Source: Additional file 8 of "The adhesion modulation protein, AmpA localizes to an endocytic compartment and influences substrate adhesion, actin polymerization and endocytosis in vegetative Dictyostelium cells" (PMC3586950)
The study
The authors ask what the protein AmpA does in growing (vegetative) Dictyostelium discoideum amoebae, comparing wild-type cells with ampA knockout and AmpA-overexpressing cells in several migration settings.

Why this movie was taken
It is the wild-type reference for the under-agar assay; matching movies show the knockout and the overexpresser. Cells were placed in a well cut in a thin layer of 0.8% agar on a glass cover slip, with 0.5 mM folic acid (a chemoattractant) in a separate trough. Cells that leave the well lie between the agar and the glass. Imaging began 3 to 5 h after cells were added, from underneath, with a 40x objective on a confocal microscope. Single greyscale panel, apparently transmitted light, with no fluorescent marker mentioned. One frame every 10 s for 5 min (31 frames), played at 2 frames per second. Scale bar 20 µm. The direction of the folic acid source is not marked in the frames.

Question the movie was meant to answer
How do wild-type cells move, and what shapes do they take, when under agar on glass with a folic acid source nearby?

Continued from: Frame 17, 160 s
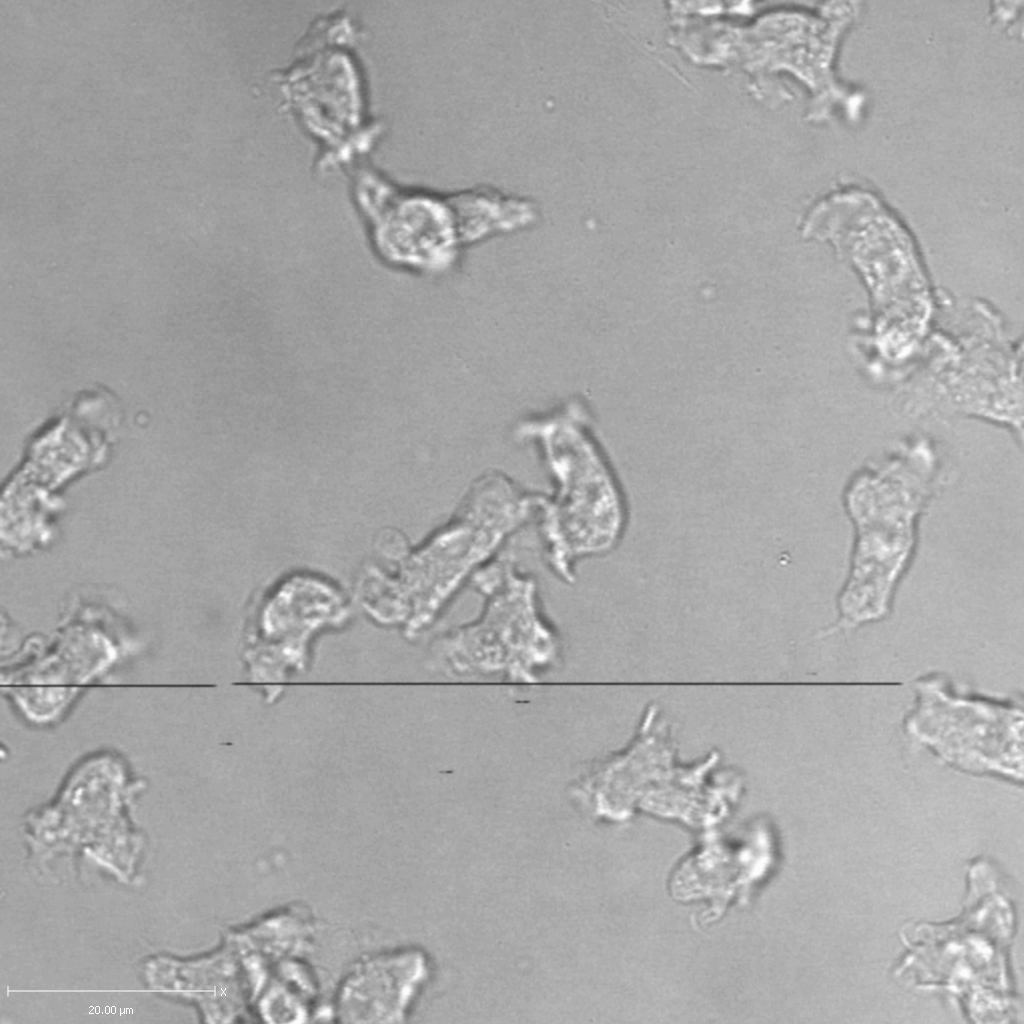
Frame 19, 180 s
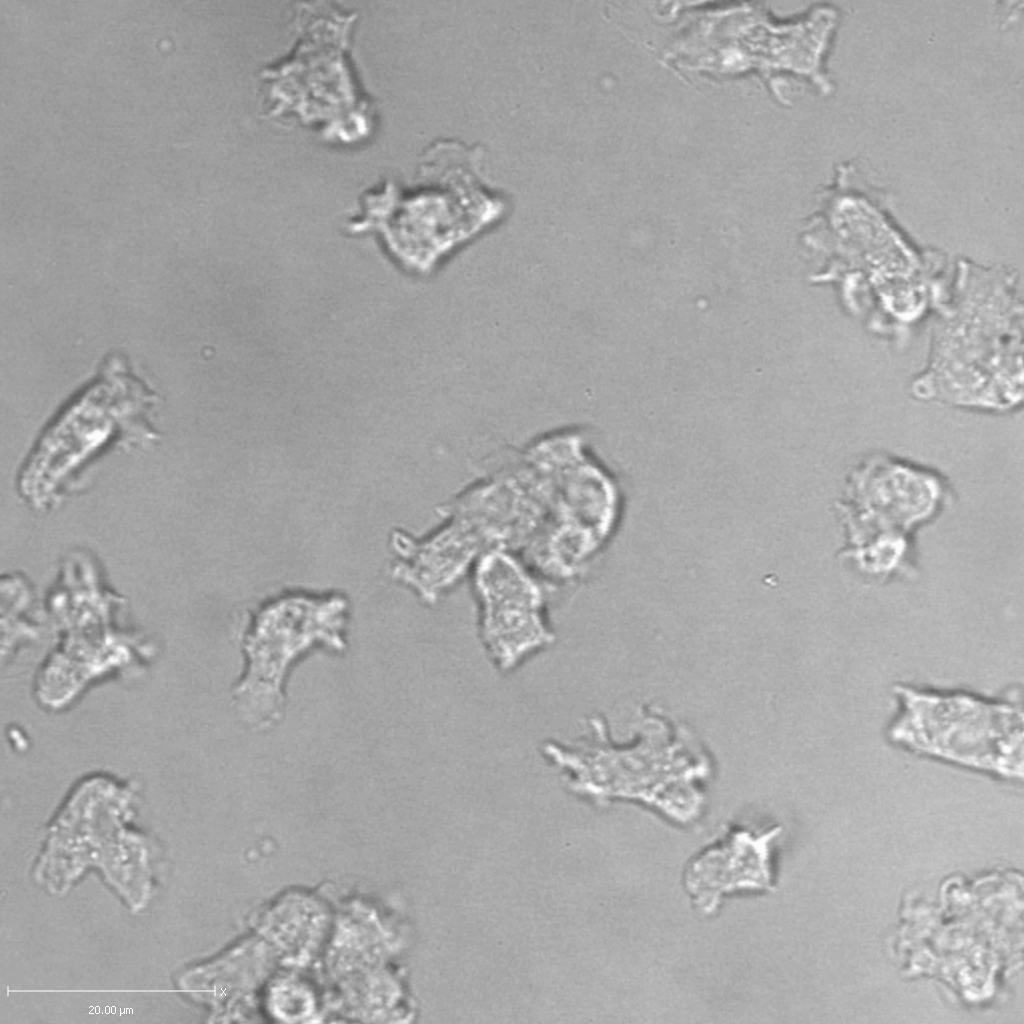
The cells are separating two steps of crawling, since a rear can retract while the front stalls or turns. The lower neighbour of the long cell draws its rear in about 4 µm, mostly after 170 s, while its leading end swings sideways without net advance. It shortens by about a third, as expected if stored contraction pulls in a rear that has lost its grip.

Direction is renewed locally. The rounded cell near the top shortens its sideways arm and opens a thin, ragged sheet along the shared bias, probably a new actin-driven front. The granular cell in the central cluster withdraws its spiky lobe and becomes a smooth wedge. The oval cell, now bent and separate from the cluster, pushes its opposing lobe out about 3 µm as a thin, clear veil. The left-edge cell keeps its polarity and advances at both ends.

The lower-left cell's upper end recedes about 2 µm as two opposite lobes extend, so its movement against the bias resumes. The elongated cell's spherical bulge is gone by 170 s, fitting a bleb; its front now meets or overlaps the curved cell that made the jagged sheet, obscuring their boundary.

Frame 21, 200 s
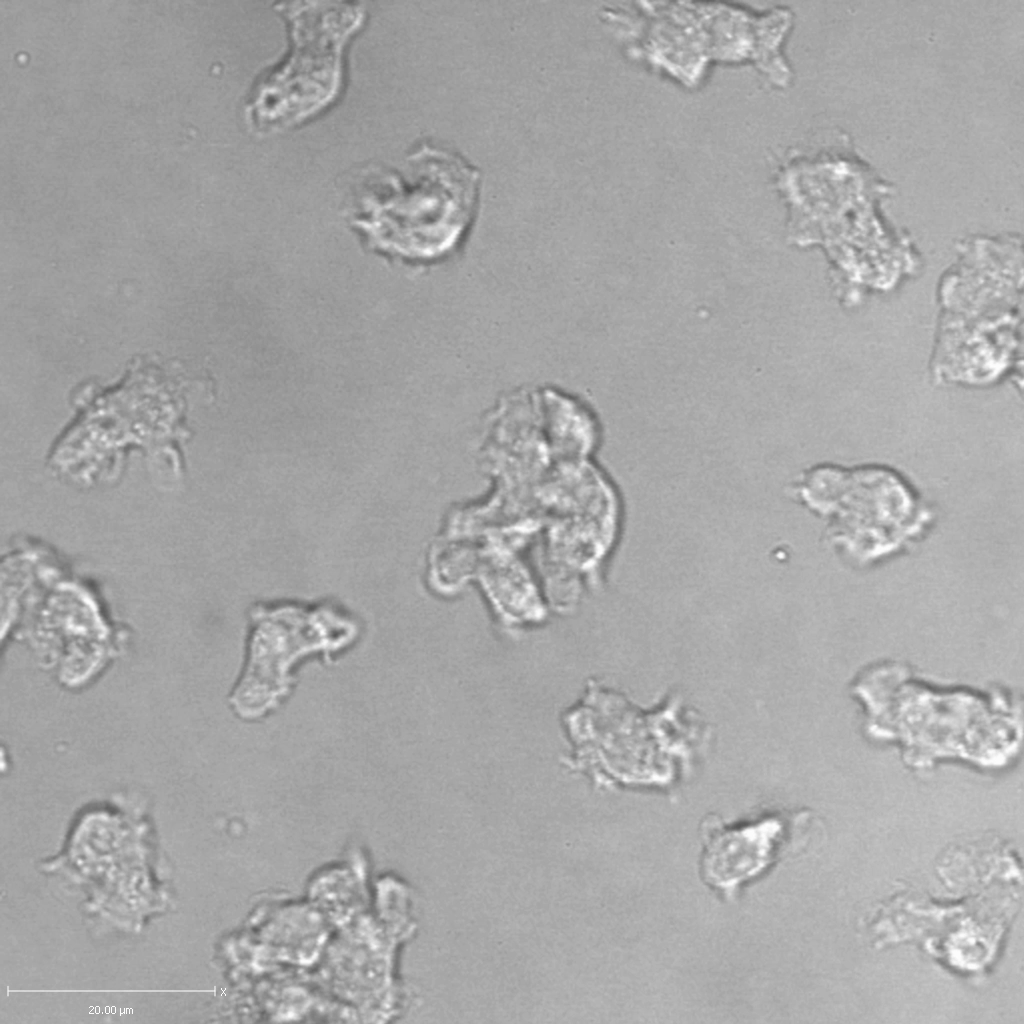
Several cells are widening and flattening, so they now advance on broad fronts. The elongated cell near the left edge turns from a narrow rod into a granular fan. Its ragged leading edge gains about 5 µm and its rear about 3 µm, which fits actin assembling along a wider arc while the rear still releases. The compact, knobby cell at upper right likewise spreads, and its last link to its neighbour parts after 190 s.

The lower-left cell merges its two opposing lobes into one end that gains about 2.5 µm as its upper end recedes about 3 µm, so the whole cell is now crawling against the shared bias.

In the central cluster, the wedge-shaped cell pulls in its free end by about 4 µm, while two lobes swell from the cluster's opposite side. Below, a cell's two curved projections enclose a bay that disappears by 200 s. This could be a macropinocytic cup, used for drinking fluid, but no vacuole is seen, so two pseudopods merging is equally possible. The small bright cell grows clear, rounded lobes at both ends within 10 s, probably blebs.

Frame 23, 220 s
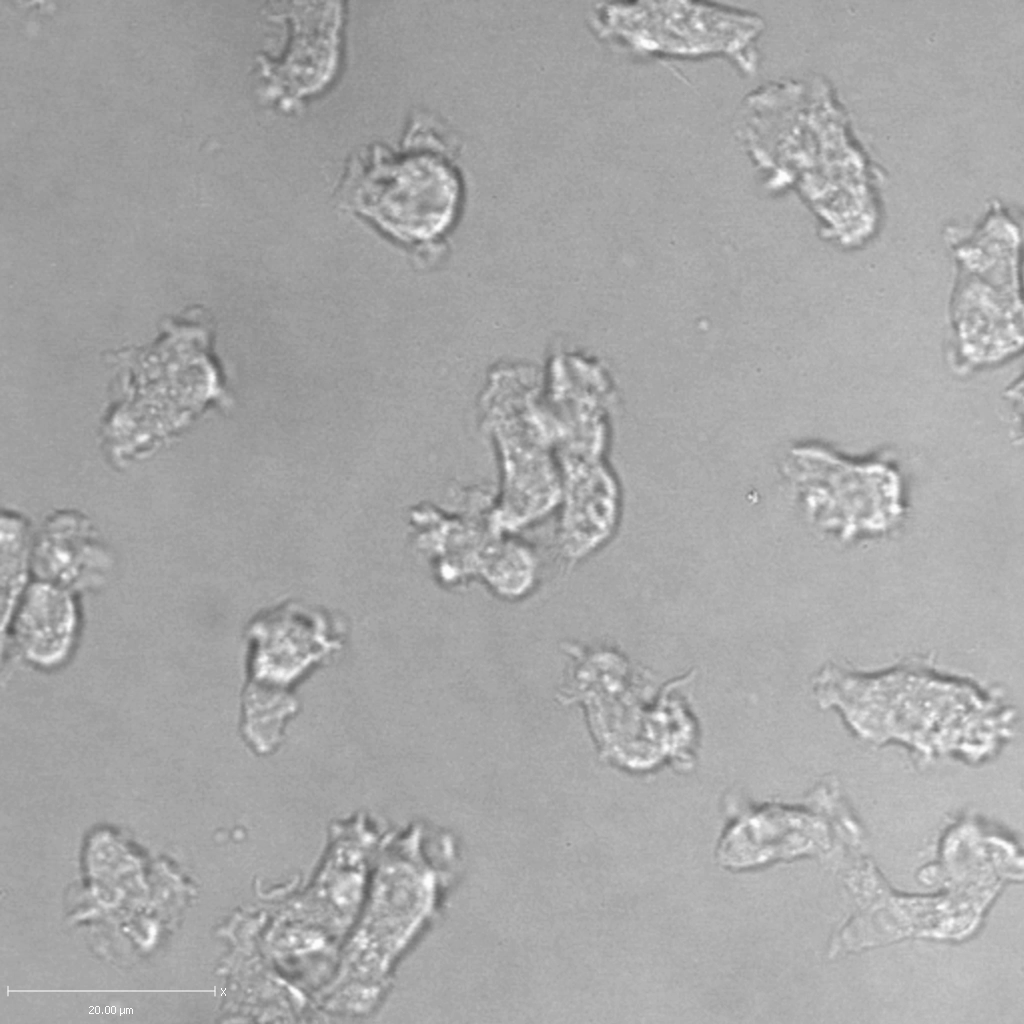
The cells are converting broad fronts into whole-body movement. At upper right, the spread cell advances about 5 µm at both ends in 20 s while keeping a wide, ragged front. The fan-shaped cell near the left edge draws in its side lobes and rear, narrowing as its front gains about 4 µm, so the fan was a passing stage.

Below the central cluster, an isolated bent cell shortens its side arm and pushes its other end out about 3 µm, against the shared bias. Granules crowd behind a sharp boundary, leaving a thin, nearly clear lobe. Probably an actin meshwork excludes organelles there, though a step in cell thickness could sharpen that line.

The small bright cell flattens as granules enter one of its rounded lobes, which becomes a working protrusion, not simply a transient bleb. Fronts in the bottom cluster advance 3–5 µm, aligning two cells side by side. The lower-left cell extends sideways as well as opposite its old front, so it is changing course again.

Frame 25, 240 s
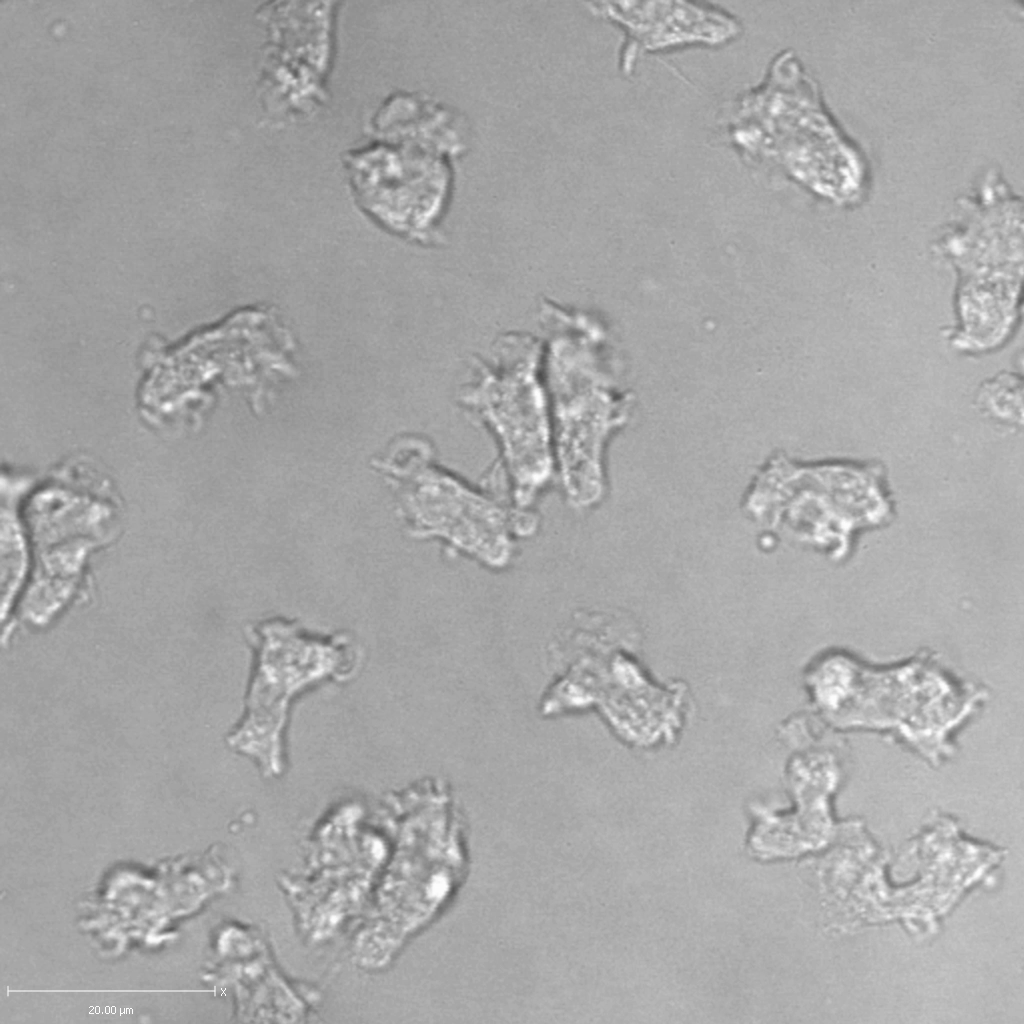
The cells are renewing their fronts faster than they renew their bodies, so direction can change before the rear moves. Right of and below the central cluster, a cell drops its threadlike projection after 230 s and by 240 s has a thin, nearly granule-free sheet reaching about 4 µm along the shared bias. Probably a new Arp2/3-driven front has opened with organelles still held back. The rounded cell near the top likewise builds a broad lobe, joined to its body by a narrow waist.

In the central cluster, the right-hand cell advances about 5 µm in front and 4.5 µm behind, while the knobbly cell below stretches into a rod. The upper-right cell narrows as its rear catches up.

Granules now fill the isolated bent cell's clear lobe, so their exclusion was temporary. The lower-left cell extends farther sideways, so after backing away from its old front it is turning. Rounded, ring-like edges at several cell ends could be blebs or macropinocytic cups; no vacuole uptake settles it.

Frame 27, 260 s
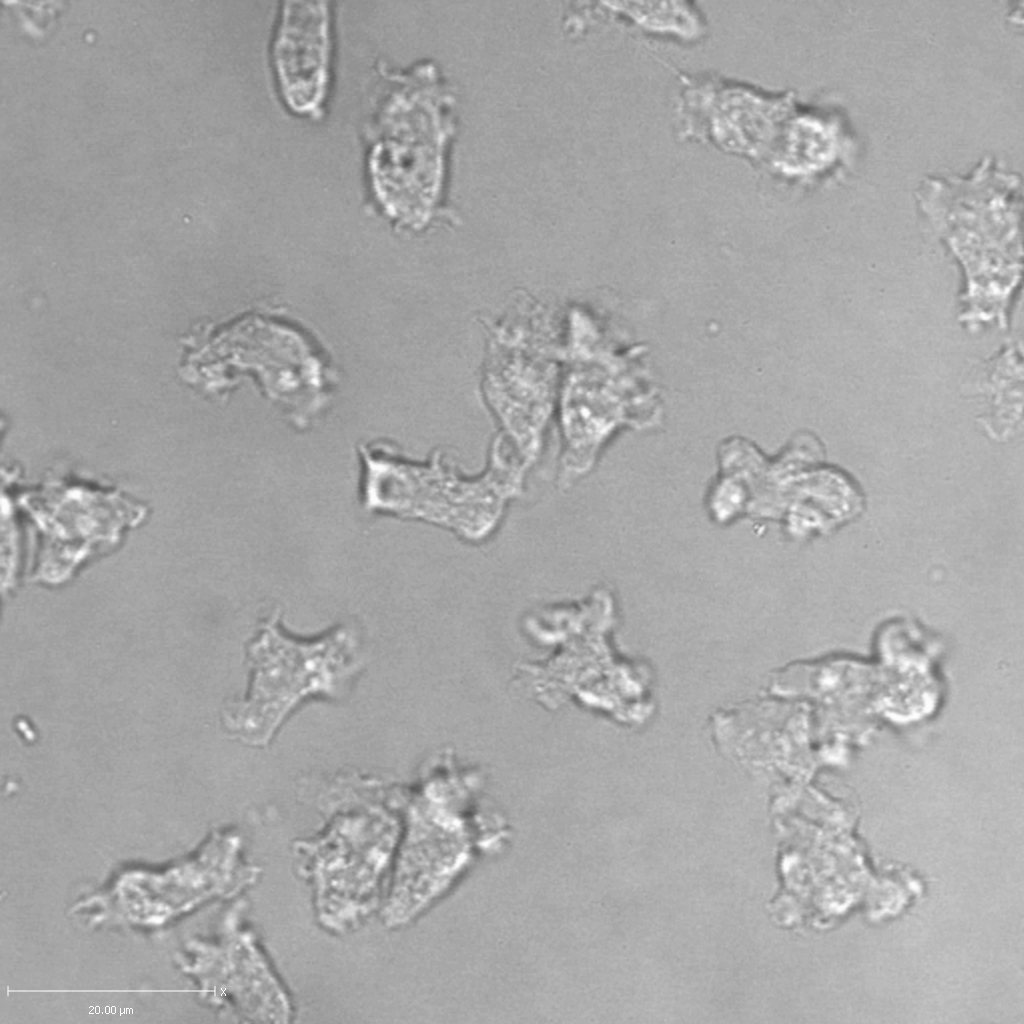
The cells are testing whether their newest fronts can carry the body, and success varies. In the rounded cell near the top, granules fill the new lobe and the waist disappears; the front gains about 3 µm and the rear follows partway. The cell below the central cluster fills its thin sheet within 10 s but gains only about 2 µm, then carries curled, bright-edged lobes, perhaps lifting off the glass.

Other cells redirect. The upper-right cell withdraws its tip and extends about 5 µm sideways as its rear rounds up. At lower right, a curved cell retracts one arm by about 8 µm, probably by myosin II contraction, while the small cell ahead of it passes through a narrow shape and spreads against its neighbour.

The compact cell right of the central cluster raises two smooth, clear domes within 10 s, strong bleb candidates. Both central cells still follow the shared bias, their rears releasing.

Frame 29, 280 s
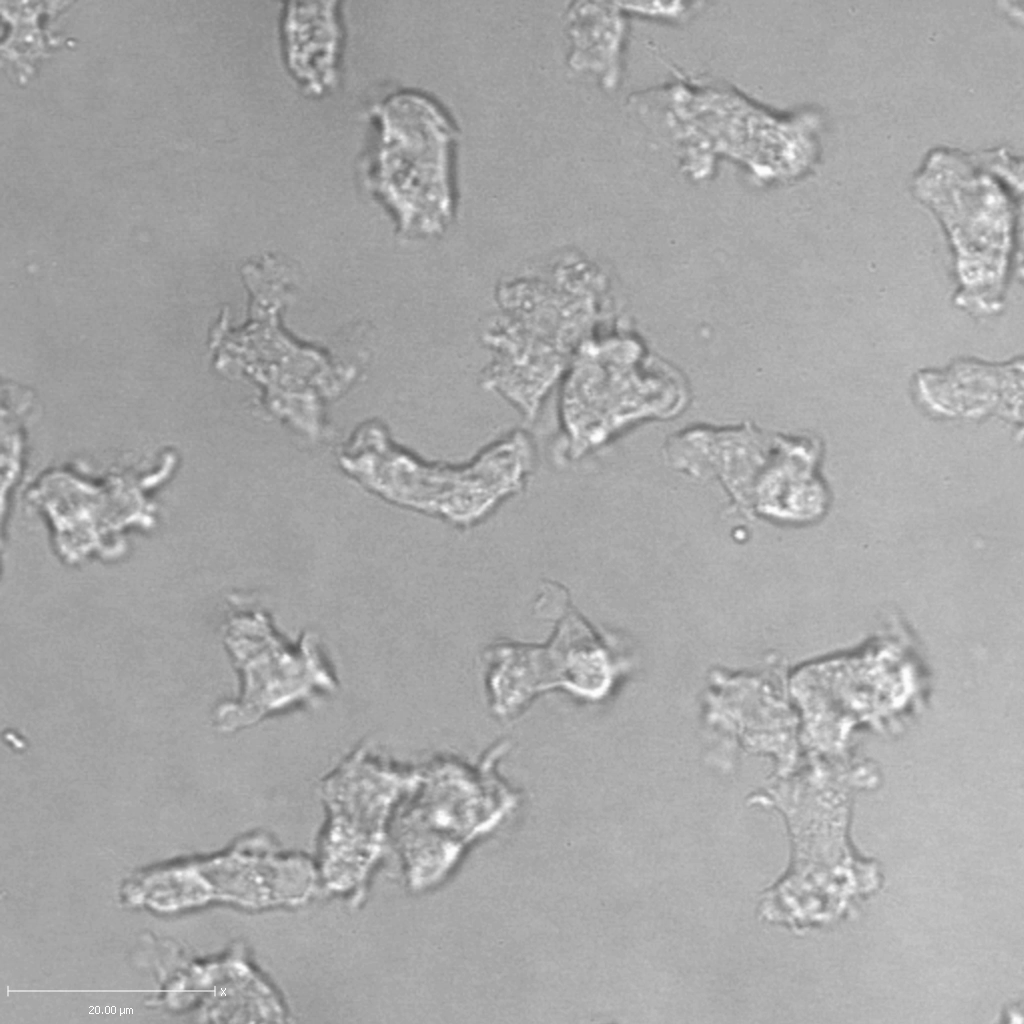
The cells are turning newly opened fronts into body movement, while fronts that stop being renewed are withdrawn. The compact cell right of the central cluster loses its smooth domes by 270 s: a thin arm extends from where one stood, and the other collapses into a small, folded remnant. By 280 s granules fill the arm, and both cell ends have moved about 4 µm. The domes' brief life fits blebs; one may have started the arm, which actin then probably extended.

The cell below the central cluster opens and fills a new lobe, while the curled lobe on its other flank becomes a thin, clear veil, probably emptied by contraction. The lower-left cell advances 5–6 µm at both ends, so its sideways turn is now established.

Success remains uneven. The rounded cell near the top loses its ragged front, which recedes about 2.5 µm into a smooth edge. The arched cell left of the cluster grows competing arms. At lower right, a stretched cell keeps granules crowded at one end, leaving a thin, granule-poor middle.

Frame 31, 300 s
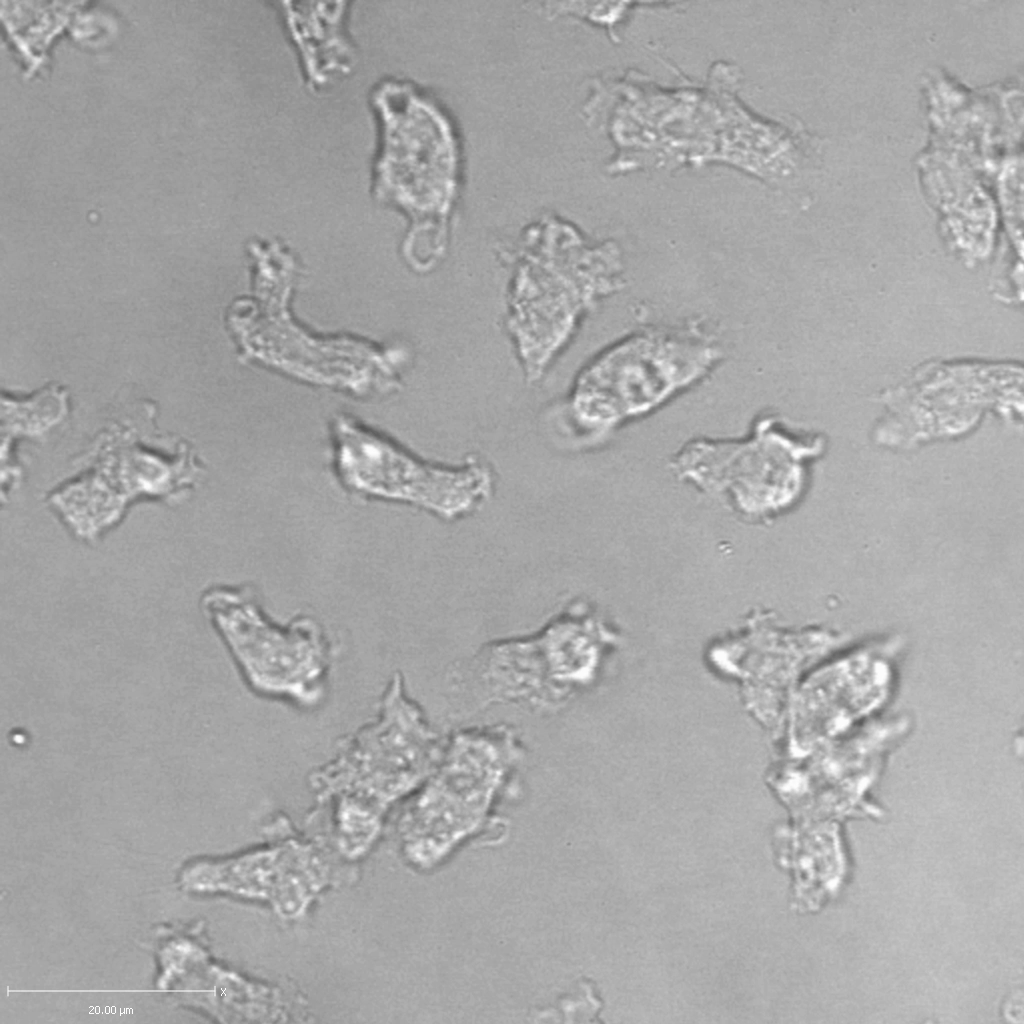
The cells end the recording still trading one front for another, with grip and rear release deciding which fronts move the body. The central cells part: one advances about 3.5 µm at both ends, while its neighbour stretches along the shared bias behind a thin, ragged sheet. The cell below them loses its clear veil and spreads the opposite lobe, supporting contractile emptying of the veil. The isolated bent cell pulls in, within 10 s, the lobe it had held out against the bias; its opposite end then gains about 3 µm, so that long-lived lobe finally lost.

The stretched lower-right cell narrows its granular end and shortens as its thin middle disappears, probably delayed contraction pulling in a gripping rear, though overlapping neighbours obscure its boundary. The lower-left cell's rear gains about 5 µm while its front stops against a neighbour. The upper-right cell flattens and extends sideways.

The rounded cell near the top forms a smooth, clear bulge at its trailing end within 10 s, probably a bleb, but its fate is unseen.

Over five minutes, these wild-type cells crawl by repeated shape changes, using mainly ragged, probably actin-driven fronts and some likely blebs. Of 13 cells that can be followed, 11 end displaced toward the shared side; without a marked folate source, this bias cannot prove chemotaxis.

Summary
These growing amoebae crawl by opening a front, filling it with granular cytoplasm and releasing the rear. In other work, folate signalling biases Arp2/3-driven actin at the front while myosin II contracts the rear; neither is labelled here. At 0 s the cells are elongated, bent or many-armed, with scattered axes. By 60 s rival projections resolve into single fronts, often within 10 s, but dominance is brief. From 80 to 120 s, thin ragged sheets fill and become lobes, and many new fronts share a direction. Rears lag differently: the lower neighbour of the long cell stalls behind at 120 s, narrows to a thread by 160 s and pulls in by 180 s, probably as contraction overcomes grip. From 200 to 240 s some cells widen, then narrow as their bodies follow. Two cells resist the shared direction: the lower-left cell backs away from its old front between 60 and 200 s, then turns sideways; the isolated bent cell holds a lobe out the opposite way until it pulls it in by 290 s. The two central cells part by 300 s. Clear, short-lived bulges suggest occasional blebs.

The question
The movie answers it partly. The shapes are clear: wild-type cells are usually elongated or wedge-shaped, but become fan-shaped, bent, compact or many-armed within tens of seconds (0, 100, 160, 240 and 300 s). Cells usually move by ragged, probably actin-driven fronts and delayed rear release. In productive bouts, fronts gain about 3.5–5 µm in 20 s, roughly 10–15 µm/min (100, 220 and 240 s). Averaged along hand-drawn tracks, 13 cells move at about 4–12 µm/min (median about 7), because stalls and turns intervene. Of these cells, 11 end displaced toward the same side, one goes the opposite way and one drifts across, so the bias is real in this field but partial. Without a marked folate source, chemotaxis is unproven. A role for AmpA needs the matching movies, which were recorded at about 2.3-fold lower magnification, so shapes must be compared at matched scale.

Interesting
1. Some smooth, clear bulges appear and vanish within 10–20 s at flanks or rears (100, 160–170 and 260–270 s). In other work under agarose, blebs are rounded and expand abruptly, whereas pseudopods are irregular and expand more slowly [PMC7007555]. Most bulges here do not steer the cell, but an arm grows where one dome stood (270 s), so a bleb might sometimes start a front. I am moderately sure they are blebs. Membrane and F-actin reporters imaged every second, with softer and stiffer agar and myosin II-null cells, would test this.

2. Ring-like edges sit on several cell ends (240 s). They could be macropinocytic cups, meaning that drinking fluid competes with crawling for actin. My confidence is low because no closure into a vacuole was seen. Fluorescent dextran and a PIP3 reporter would distinguish cups from folded lobes or blebs.

3. Two central cells align flank to flank (240 s), then separate by 300 s; a lower pair also lies in parallel. Brief contact might guide direction, but shared folate bias or crowding could explain it equally well. I am unsure. Tracking many encounters in uniform folate and in a known gradient, at varied cell density and with cell-adhesion mutants, would separate these causes.

